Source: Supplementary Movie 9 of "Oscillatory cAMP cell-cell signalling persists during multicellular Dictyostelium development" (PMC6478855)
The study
The authors put a FRET sensor for cAMP, based on Epac1, into the social amoeba Dictyostelium discoideum and film starved cells at successive stages of development, in normal cells and in mutants. During early aggregation, starving cells are known to signal to each other with cAMP and move towards it.

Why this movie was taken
It shows an aggregate of the double mutant tgrB1-/tgrC1-, which lacks two cell contact molecules used in self recognition and stops development at the mound stage. Single grey panel: the FRET ratio (465/525 nm emission), which reports cAMP inside the cells; a higher ratio means more cAMP. Brighter grey is presumably a higher ratio, but no intensity key is given. 20x magnification, one frame every 30 s, about 90 min in all (182 frames). No clock or scale bar is printed in the frames.

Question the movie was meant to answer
How does the cAMP signal behave across the aggregate in this mutant, in space and in time, over the recording?

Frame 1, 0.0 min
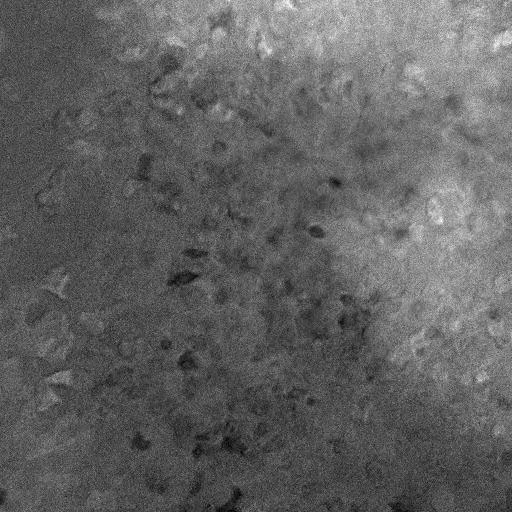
This is a mound of starved Dictyostelium amoebae, thousands of cells that normally coordinate by relaying cAMP. In wild-type aggregation, extracellular cAMP binds the receptor cAR1 and switches on the adenylyl cyclase ACA. The cell makes cAMP and secretes some to excite its neighbours, then adapts, while phosphodiesterases clear the signal inside and out. Excitation followed by a refractory period lets waves travel in one direction. The Epac1 sensor opens when it binds cAMP, losing FRET and raising the 465/525 ratio, so it reports each cell's internal response. TgrB1 and TgrC1 normally bind each other across cell contacts; without them development stalls at the mound. The experiment asks whether these stalled cells keep signalling, and whether they do so in concert.

At this moment cAMP is probably unevenly distributed: the ratio is high in a broad curved territory along one side of the aggregate and low across the middle. The transition spans several cells, as expected if neighbours respond together in a wave. Scattered single cells depart from their surroundings, perhaps through differing sensor levels or responsiveness. The flat, featureless margin is probably cell-free. One frame cannot separate a travelling wave from a fixed difference in ratio, or from uneven background.

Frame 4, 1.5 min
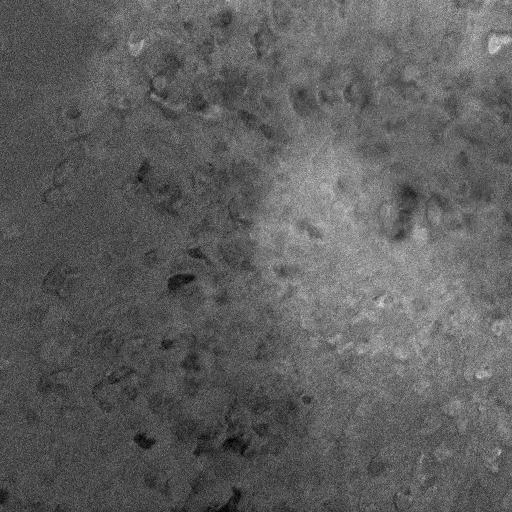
A cAMP wave is travelling through the mound, so the earlier alternatives of a fixed difference or uneven background cannot explain the main pattern. Cells in the low-ratio middle switch to a high ratio one group after another, and the front advances several cell lengths in 1.5 min. Behind it the ratio falls across the side that was high at the start. The cells barely move: a low-ratio cell just ahead of the front stays put and its ratio rises as the front reaches it. The signal is therefore passed between cells, not carried by them.

This fits relay, with cAMP from excited cells triggering ACA in the next ones while those behind adapt and degrade theirs. It also suggests that relay survives here without TgrB1–TgrC1 contacts. A few cells behind the front have dropped well below their neighbours, perhaps recovering faster. Some cells at the opposite edge also lost their high ratio, possibly the tail of an earlier response.

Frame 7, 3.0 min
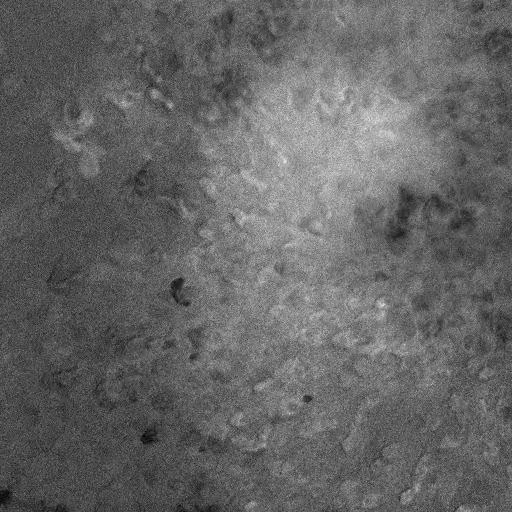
The cAMP wave keeps spreading, and it is now bending. Its outer edge recruits another few cell lengths of the low-ratio middle, and most very low cells there rise as it reaches them. The response also climbs into cells above the original high territory, while cells on its inner flank, around a persistently low cluster, fall back. The high region thus swings partly around that cluster, with cells barely moving. One simple reading is that recovering, refractory cells block the wave on one flank and it curls round them, as in the spiral waves known from wild-type aggregates. A completed turn would be needed to show rotation.

At the far margin, a small group switches on ahead of the main front, separated from it by low-ratio cells, and this activity shifts along the edge. That fits the earlier guess of a preceding wave still travelling outward. One small low-ratio cell stays low inside the excited zone, probably unresponsive or lacking working sensor.

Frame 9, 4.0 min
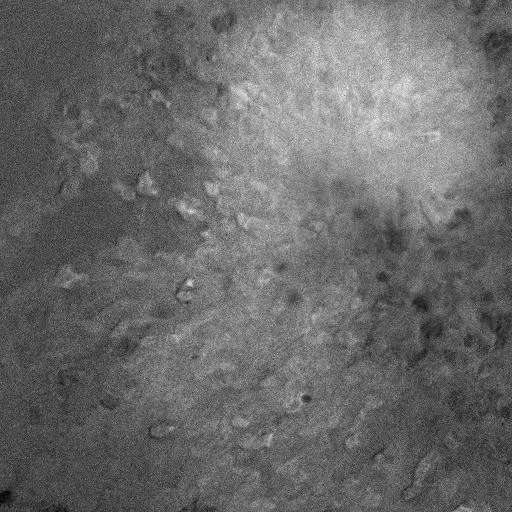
The cAMP wave is now turning around the low-ratio cluster, which strengthens the spiral reading. Its inner end sweeps through the cells above the cluster and down its far side, where low cells rise step by step at 3.5 and 4.0 min. Meanwhile the cells it excited earlier, on the near side, fall back. Some cells at the cluster's far edge now respond too, so these at least were refractory or not yet reached, rather than unable to signal. Probably the tip pivots on recovering cells and re-enters tissue as it regains excitability; a full circuit has not been seen.

The outer arm keeps moving toward the margin. Isolated very low cells there change state fast: one crescent-shaped cell is still mostly low at 3.5 min but partly above its surroundings 30 s later, as expected of an all-or-none ACA response. The leading marginal group is fading, consistent with adaptation. The small dark cell still does not respond, supporting a missing sensor or a dead cell.

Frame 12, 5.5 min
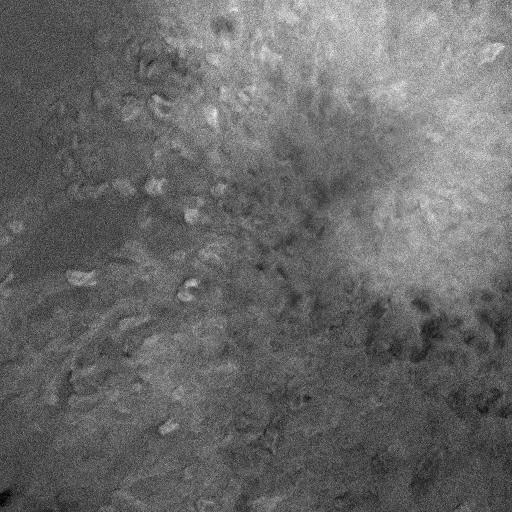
The inner end of the cAMP wave is invading the formerly low cluster, so most of its cells could respond and were waiting or refractory. The front crosses several cell lengths in 1.5 min, and the very low cells just beyond it have yet to respond. The centre of the mound, excited at 4.0 min, loses its high ratio over the same period, probably as ACA adapts and phosphodiesterase degrades the cAMP. The low core has thus moved into recently excited cells. This is what a rotating spiral tip would do, though the circuit is still incomplete.

The leading edge is sharper than the trailing one, consistent with fast, self-amplifying activation and slower recovery. Near the top margin, a very low cell gives way to a high-ratio one between 4.5 and 5.0 min, another abrupt response. The outer arm continues into cells at the upper edge but is fading below. There the small low cell now stands out less because its neighbours have fallen toward its level, again suggesting that it never took part.

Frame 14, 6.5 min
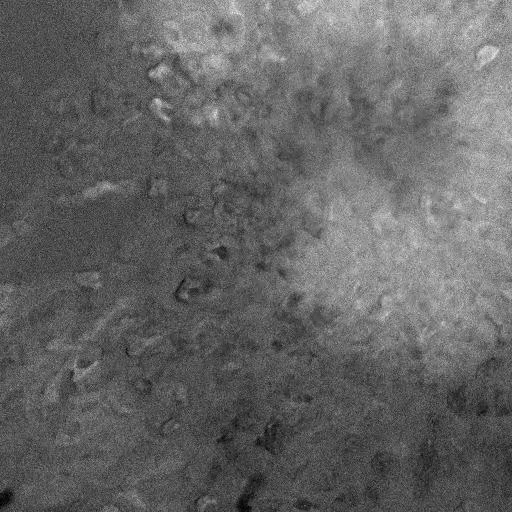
The inner end of the cAMP wave is curling back toward the mound's centre, the strongest sign yet of a rotating spiral. The front crosses most of the remaining low cluster in 1 min. The very low cells there are still low at the front's edge at 6.0 min but have risen by 6.5 min, so they were excitable and waiting. A second flank pushes sideways and back up into central tissue that was low at 5.5 min. Behind it the low core lengthens away from the tip as earlier responders fall back. The tip is probably following the recovery of cells from adaptation, although a complete circuit is not yet established.

The outer arm is dying away toward the margin. Several high cells there drop, one to below its surroundings, while another near the upper edge rises, so single-cell timing is loose. New very low cells appear well ahead of the front. They have probably reached their trough between waves, though cells moving into focus could look similar. The small low cell remains unresponsive.

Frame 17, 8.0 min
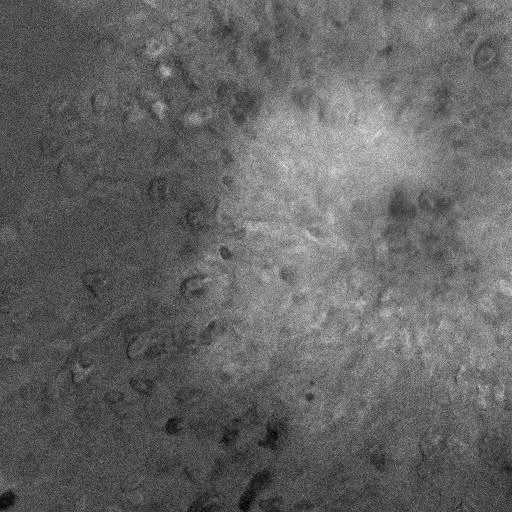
The cAMP wave has re-entered central tissue that was excited at 3 to 4 min and low at 5.5 min, so these cells have fired twice, with peaks about 5 min apart. The spiral has therefore completed one full turn, in close to 6 min. From 6.5 min the front pushes into the low band above it and sideways toward the margin, several cell lengths in 1.5 min, and also advances through the low cells below. Many very low cells rise as it arrives, which supports the view that they had recovered and were waiting.

Behind the tip, a new low core appears at 7.0 min, then deepens and spreads into cells that were high at 6.5 min, probably as ACA adapts and phosphodiesterase removes cAMP. The earlier arm above fades, and one conspicuous high cell there falls from high to low between 7.0 and 8.0 min. A few cells near the upper margin stay high while their neighbours fall, so recovery varies between cells. Relay can evidently repeat here without TgrB1–TgrC1.

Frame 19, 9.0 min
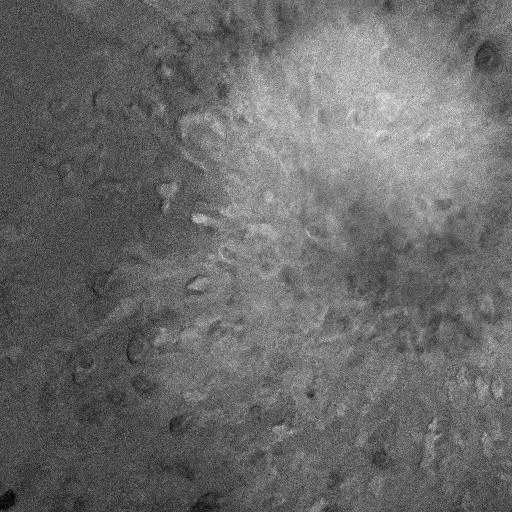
The cAMP wave's inner end is curling round the low core again, repeating the turn seen near 4.0 min. This supports a rotating spiral with a period of very roughly 5 min. From 8.0 to 9.0 min, excitation climbs into the cells above, spreads sideways, then bends down into the upper part of the low cluster, whose very low cells rise. The low core shifts to the cells just behind, which were high at 8.0 min, probably because ACA has adapted and phosphodiesterase is clearing their cAMP.

The outer arm recruits cells toward the margin. Several very low cells end up at or above their surroundings, some within 30 s, again suggesting all-or-none activation. One large cell just ahead of the inner front drops further, showing that it has not yet fired. Near the upper margin, the late high cells finally fall back, so their recovery was delayed, not absent. The small unresponsive cell stays low inside the excited zone.

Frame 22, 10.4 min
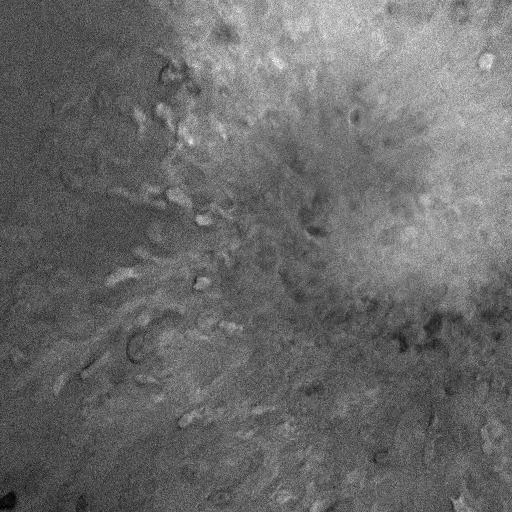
The cAMP wave is sweeping down the far side of its core and into the low cluster again, much as it did at about 5.5 min. This supports repeated rotation at roughly 5 min per turn. The front crosses many cell lengths in 1.4 min, while a few cells just beyond it become even more distinct at a very low ratio, so they have not yet fired.

Behind the front, the low core spreads up into cells that were high at 9.0 min. One cell there falls well below its neighbours, probably through faster removal of cAMP or a different sensor level. The fall is gradual across the tissue, consistent with ACA adaptation and phosphodiesterase action.

The outer arm reaches the upper edge and recruits cells along the margin. One very low cell in its path holds through 9.4 min, begins to change at 9.9 min and is above its surroundings by 10.4 min. It switches well after its neighbours, so excitation is sharp but its timing varies between cells.

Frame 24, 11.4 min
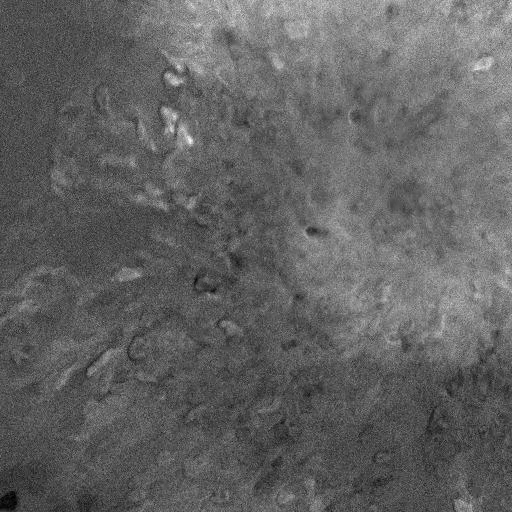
The cAMP wave is curling back toward the mound's centre, as it did at 6.5 min, about 5 min earlier, which again supports a rotating spiral of roughly that period. This time it is weaker: the mean excitation around the core is about two thirds of that at 6.5 min, and still falling. Its leading edge advances several cell lengths through the low cluster. Very low cells there rise in sequence, the nearer by 10.9 min and most of the farther ones by 11.4 min, and a few elongated cells just behind the edge overshoot their neighbours. A second flank raises cAMP in the central tissue that was the low core at 10.4 min, but only faintly. The new core lies in cells that were high then, probably now adapting as phosphodiesterase clears their cAMP. One small central cell stays very low as its surroundings rise, so it is unresponsive or lacks working sensor.

The outer arm fades across the inner tissue but reaches cells farther out along the margin. One marginal cell there switches from low to high by 10.9 min, while two cells behind the arm lose their high ratio, one ending below its neighbours.

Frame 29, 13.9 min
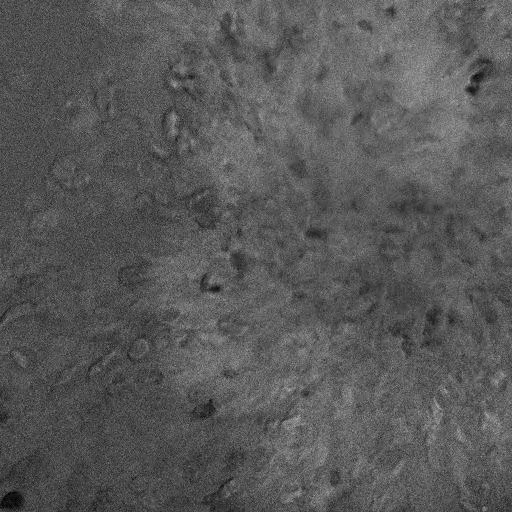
The cAMP spiral is failing on its third turn. Its outer arm still spreads toward the lower tissue and lateral margin, crossing many cell lengths in 2.5 min, and the lower cells respond at about 85% of the previous turn's rise. The inner end does not recover its strength: central cells rise only about a quarter as much as before, and the cells above the core, strongly excited at 9.0 min, show less than a tenth of that rise by 13.9 min. A weak, broken ring around an enlarged low core replaces the single curling tip. The interval since the previous pulse has shortened to about 4.5 min, so some cells may be re-excited before they recover. Fewer cells able to fire there is another possibility.

Very low cells ahead of the arm rise in turn. One elongated cell goes from below to above its surroundings between 12.4 and 12.9 min, while one nearer the margin is still very low at 13.9 min. Behind it, lower-central cells that were high at 11.4 min become part of the low core, mostly gradually, and one high cell near the upper side falls to very low by 12.9 min, probably through stronger cAMP removal. The small central cell still does not respond. Recognisable cells drift together slowly, the field contracting by about 1% in area per minute, so they are probably still moving up the passing cAMP signals.

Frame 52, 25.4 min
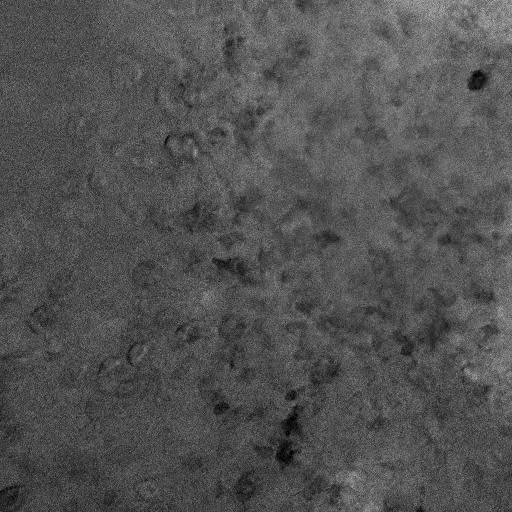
The mound has gone quiet, then begins to fire again. The last arm shrinks to the lower margin by 15.9 min and is gone by about 18 min as its cells adapt and clear cAMP, and no comparable wave appears through 21.4 min. Turns lasting about 5 min should have shown up, so the rotation did not persist here. The failure of the inner end at 11.4 to 13.9 min suggests that the spiral lost its tip and broke up, rather than simply drifting out of view. The cells' slow drift together fades with it: the cell field contracts by about 0.4% per minute from 16 to 20 min and not at all after 21 min, as expected if passing waves guided it.

By 25.4 min the ratio is high again in cells at the lower, lateral and upper edges of the imaged tissue, with only a hint at the lower edge at 23.4 min. Relay therefore survives the pause. The new activity probably enters from beyond the view, as one curved front or several; the lower edge responds first.

During the lull more very low cells stand out, including a persistent lower group, perhaps because they are fully rested or carry less working sensor. One very low cell near the upper lateral edge lengthens by 21.4 min and rounds up by 25.4 min, so it is probably alive.

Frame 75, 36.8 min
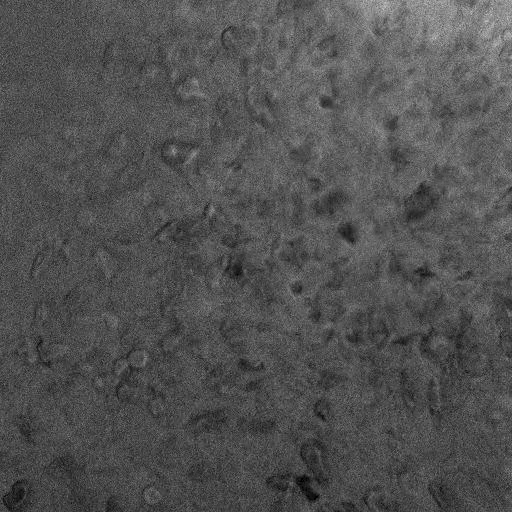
The mound has resumed periodic relay: cAMP waves now enter repeatedly from the upper lateral edge. Cells in that corner are high at 27.3 min, excitation shifts inward by 29.3 min, and most have fallen back by 30.8 min. The sequence repeats at 32.8 and 34.8 min, and the corner is rising again at 36.8 min. The first two peaks there are about 6 min apart, a little longer than the earlier turns, so a spiral or pacemaker probably operates outside the view. A separate front near the lower edge is evident around 27.3 min and again at 32.8 to 34.8 min.

The cells' own movement has reversed. They no longer draw together but drift toward the lateral side and spread apart, by about 1% in area per minute, as expected if cells crawl toward waves coming from several edges.

The very low cell near the upper edge rises above its surroundings at 27.3 min and is low again by 29.3 min. Part of the persistent lower group also loses its low ratio at 27.3 min and regains it. These cells therefore have working sensors and were resting. Several central cells stay low as the upper waves fade before reaching them, probably because relay is weaker there.

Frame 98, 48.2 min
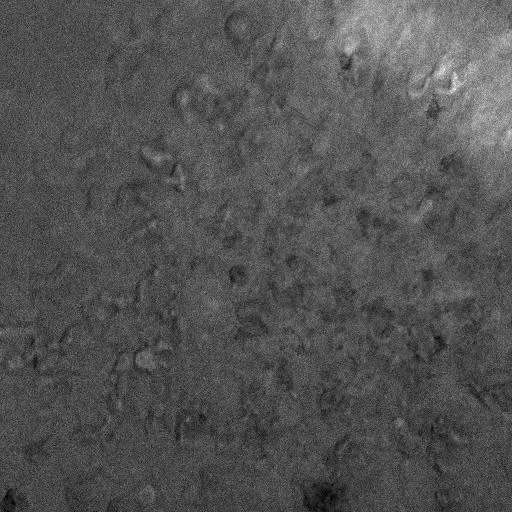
The mound keeps relaying cAMP periodically, with waves entering from the upper lateral edge about every 5 min. Cells in that corner are high at 38.8 min, excitation has moved inward by 40.8 min as they fall back, and the corner fires again from 42.8 to 44.3 min, recovers by 46.2 min and is high at 48.2 min. The steady interval supports a spiral or pacemaker outside the view, though its type cannot be seen.

The lower source does not keep pace. Its front is clear at the lower lateral edge at 38.8 min, leaves only a faint inward trace at 40.8 min, and no comparable front follows. The upper source may have entrained that region, or relay there may have weakened.

Upper waves still die out before the centre. A large low patch in their path breaks into smaller pieces and fades by 46.2 to 48.2 min, without a clear overshoot, so its cells may be moving or changing focus rather than firing. The lower very low group becomes one compact, blurred mass, perhaps clustering or leaving focus.

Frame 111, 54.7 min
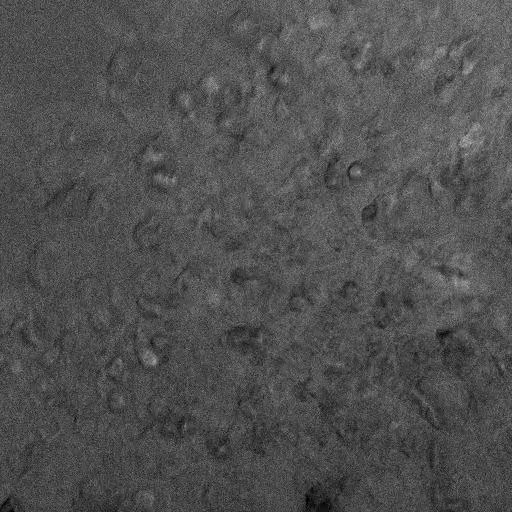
The mound fires another inward cAMP wave and then a much weaker one, so relay stays periodic but is losing strength here. Cells in the upper lateral corner are high at 48.2 min; by 50.2 min they have fallen back and excitation has moved several cell lengths inward, and by 51.7 min only a faint patch remains nearer the centre. The corner peaks again at 52.7 min, on time at about 5 min, but the response is about a quarter as strong, narrower and nearly gone by 54.7 min. Because the rhythm holds while the response falls, perhaps fewer cells fire together, ACA recovers less fully between waves, or the source has shifted so that only the wave's edge passes here.

One cell in the wave's path stands out as very low at 51.7 to 52.7 min, behind the first wave; by 54.7 min a high cell occupies its place. It may have fired with the second wave, or moved aside. Farther in, a low patch becomes a compact cell that stays low beside a higher neighbour, so the fading wave evidently did not recruit it. The lower very low mass shifts toward the edge of view, favouring movement over a cAMP response.

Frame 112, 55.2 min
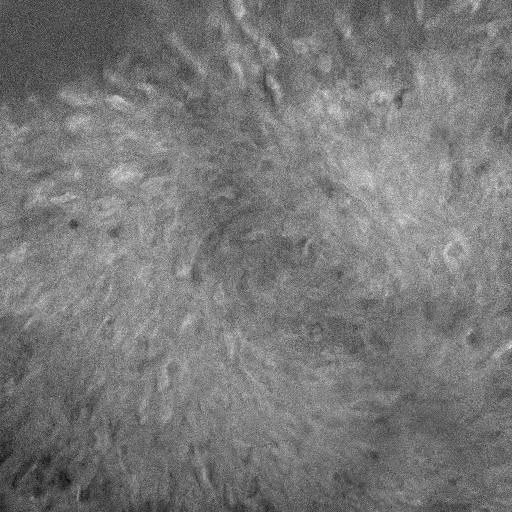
The mound cannot have changed this much in 30 s: almost every recognisable cell is replaced and elongated cells fill the field, so the view was almost certainly refocused, moved or resumed after a gap. The jump in ratio is therefore not evidence of a mound-wide cAMP surge.

In the new view, many cells are elongated and point roughly toward a common centre from the upper, lateral and lower sides. That is the arrangement expected of polarised cells converging by chemotaxis, which would suggest they can still orient without TgrB1–TgrC1, though their movement is not yet seen. cAMP appears high in two broad territories flanking a lower-ratio centre, and low again toward the lower lateral corner. These may be parts of a wave, but one frame cannot show its direction.

If this is the same mound refocused, the weakening I described in the last note may partly reflect focus drift rather than failing relay.

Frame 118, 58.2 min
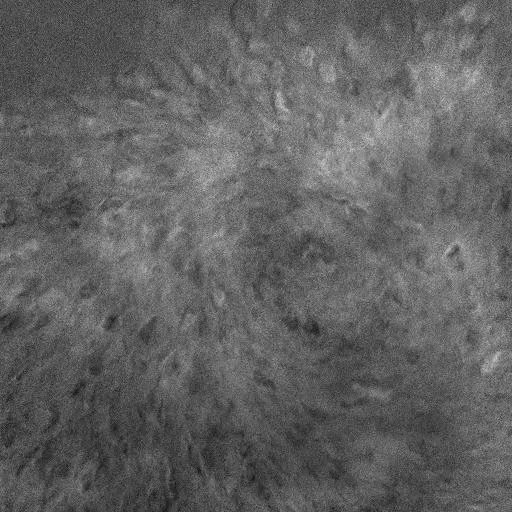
Two broad cAMP excitation arms are rotating in the same sense around the low-ratio centre, opposite to the sense of the first spiral, so the two flanking territories in the last note were indeed travelling responses, probably a two-armed spiral. From 55.7 to 58.2 min, one arm spreads from the upper flank, past the upper tissue, to the cells below the cell-free corner. The other leaves those cells, passes through the lower tissue by 56.7 min, and climbs the opposite flank by 57.7 min. This is roughly half a turn in 3 min. Some lateral-flank cells already peak twice, near 56.2 and again at 57.7 to 58.2 min, so fronts revisit them within about 2 min and there may be additional weaker arms.

Behind the arms, the lower tissue falls low, probably through adaptation and phosphodiesterase. Several single cells there drop far below their neighbours by 57.2 min and remain low.

Relay moves the pattern, because cells travel far more slowly than the fronts. They do converge: the cell field contracts by about 1.5% in area per minute and turns slightly against the arms' rotation. That is what chemotaxis toward each oncoming front would produce, so these cells can probably still follow cAMP without TgrB1–TgrC1. Strong relay here shows that the earlier fading was not mound-wide failure, if this is the same mound.

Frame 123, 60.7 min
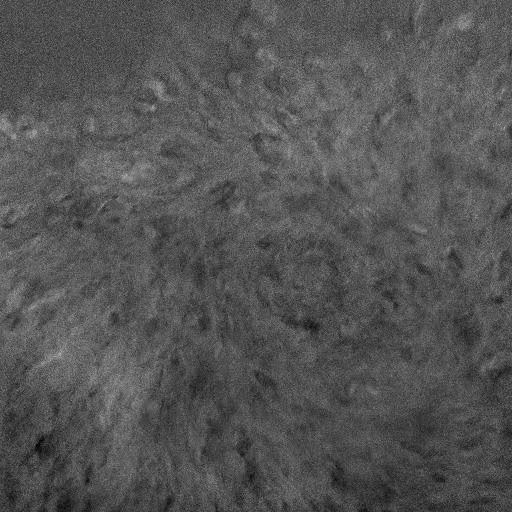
The mound's cAMP arms keep turning in the same sense, supporting a multi-armed spiral, but they lose strength by 60.7 min. From 58.2 min, one arm leaves the cells below the cell-free corner and sweeps down and outward, reaching the lower lateral tissue by 59.7 to 60.7 min as the cells behind it fall back. On the opposite flank, a new front becomes distinct by 58.7 to 59.2 min while the previous response above it fades, then turns upward and inward. Cells on the upper and lateral flanks thus fire again after 1.5 to 2 min, whereas some lower lateral cells wait about 5 min, so the rate varies across the mound.

By 60.7 min that second front is diffuse. Wild-type loose mounds are reported to oscillate about every 2.5 min, between slower rhythms before and after (PMC6345914), so fast firing is not in itself a mutant defect. Cells driven still faster may recover incompletely and make less cAMP, though one weak response cannot establish this.

One very low cell in the descending arm's path stays low as its neighbours rise, nearly matches them at 60.2 min and is dropping again by 60.7 min, a delayed response. A low pair near the centre never rises. Cells still point inward and keep converging, at about 1.3% in area per minute.

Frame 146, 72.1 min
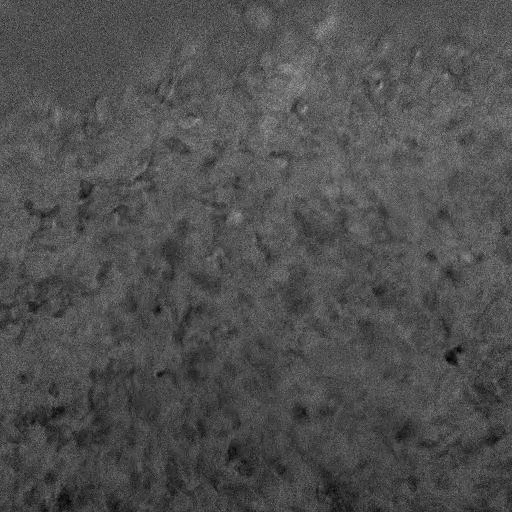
The mound's organised cAMP waves have stopped in this view, leaving only small local responses. The last arm, still strong in the lower lateral tissue at 60.7 min, is gone by 62.7 min, probably as ACA adapts and phosphodiesterase clears its cAMP. No comparable arm follows. A continuing spiral should appear somewhere in each frame, so gaps between frames are unlikely to hide it. The fading at 60.7 min was therefore an early sign of collapse, perhaps because too few cells had recovered enough to sustain relay. Some cells can still fire: a few near the upper margin are high from about 63.6 to 66.6 min, a small group at the upper lateral edge rises and falls between 67 and 69.6 min, and an upper patch is high at 72.1 min. The first two stay within a few cell lengths.

The cells' order decays more slowly. Elongated cells still point inward at 62.7 to 64.6 min but look shorter, rounder and less aligned by 70.1 to 72.1 min, when local alignment is little more than half its level at 61 min. Convergence slows in step, from about 1.1% in area per minute at 61 to 64 min to 0.5% at 68 to 72 min. They have probably lost their repeated chemotactic cue, although focus drift could contribute to the change in shape. Scattered low cells persist, consistent with rest.

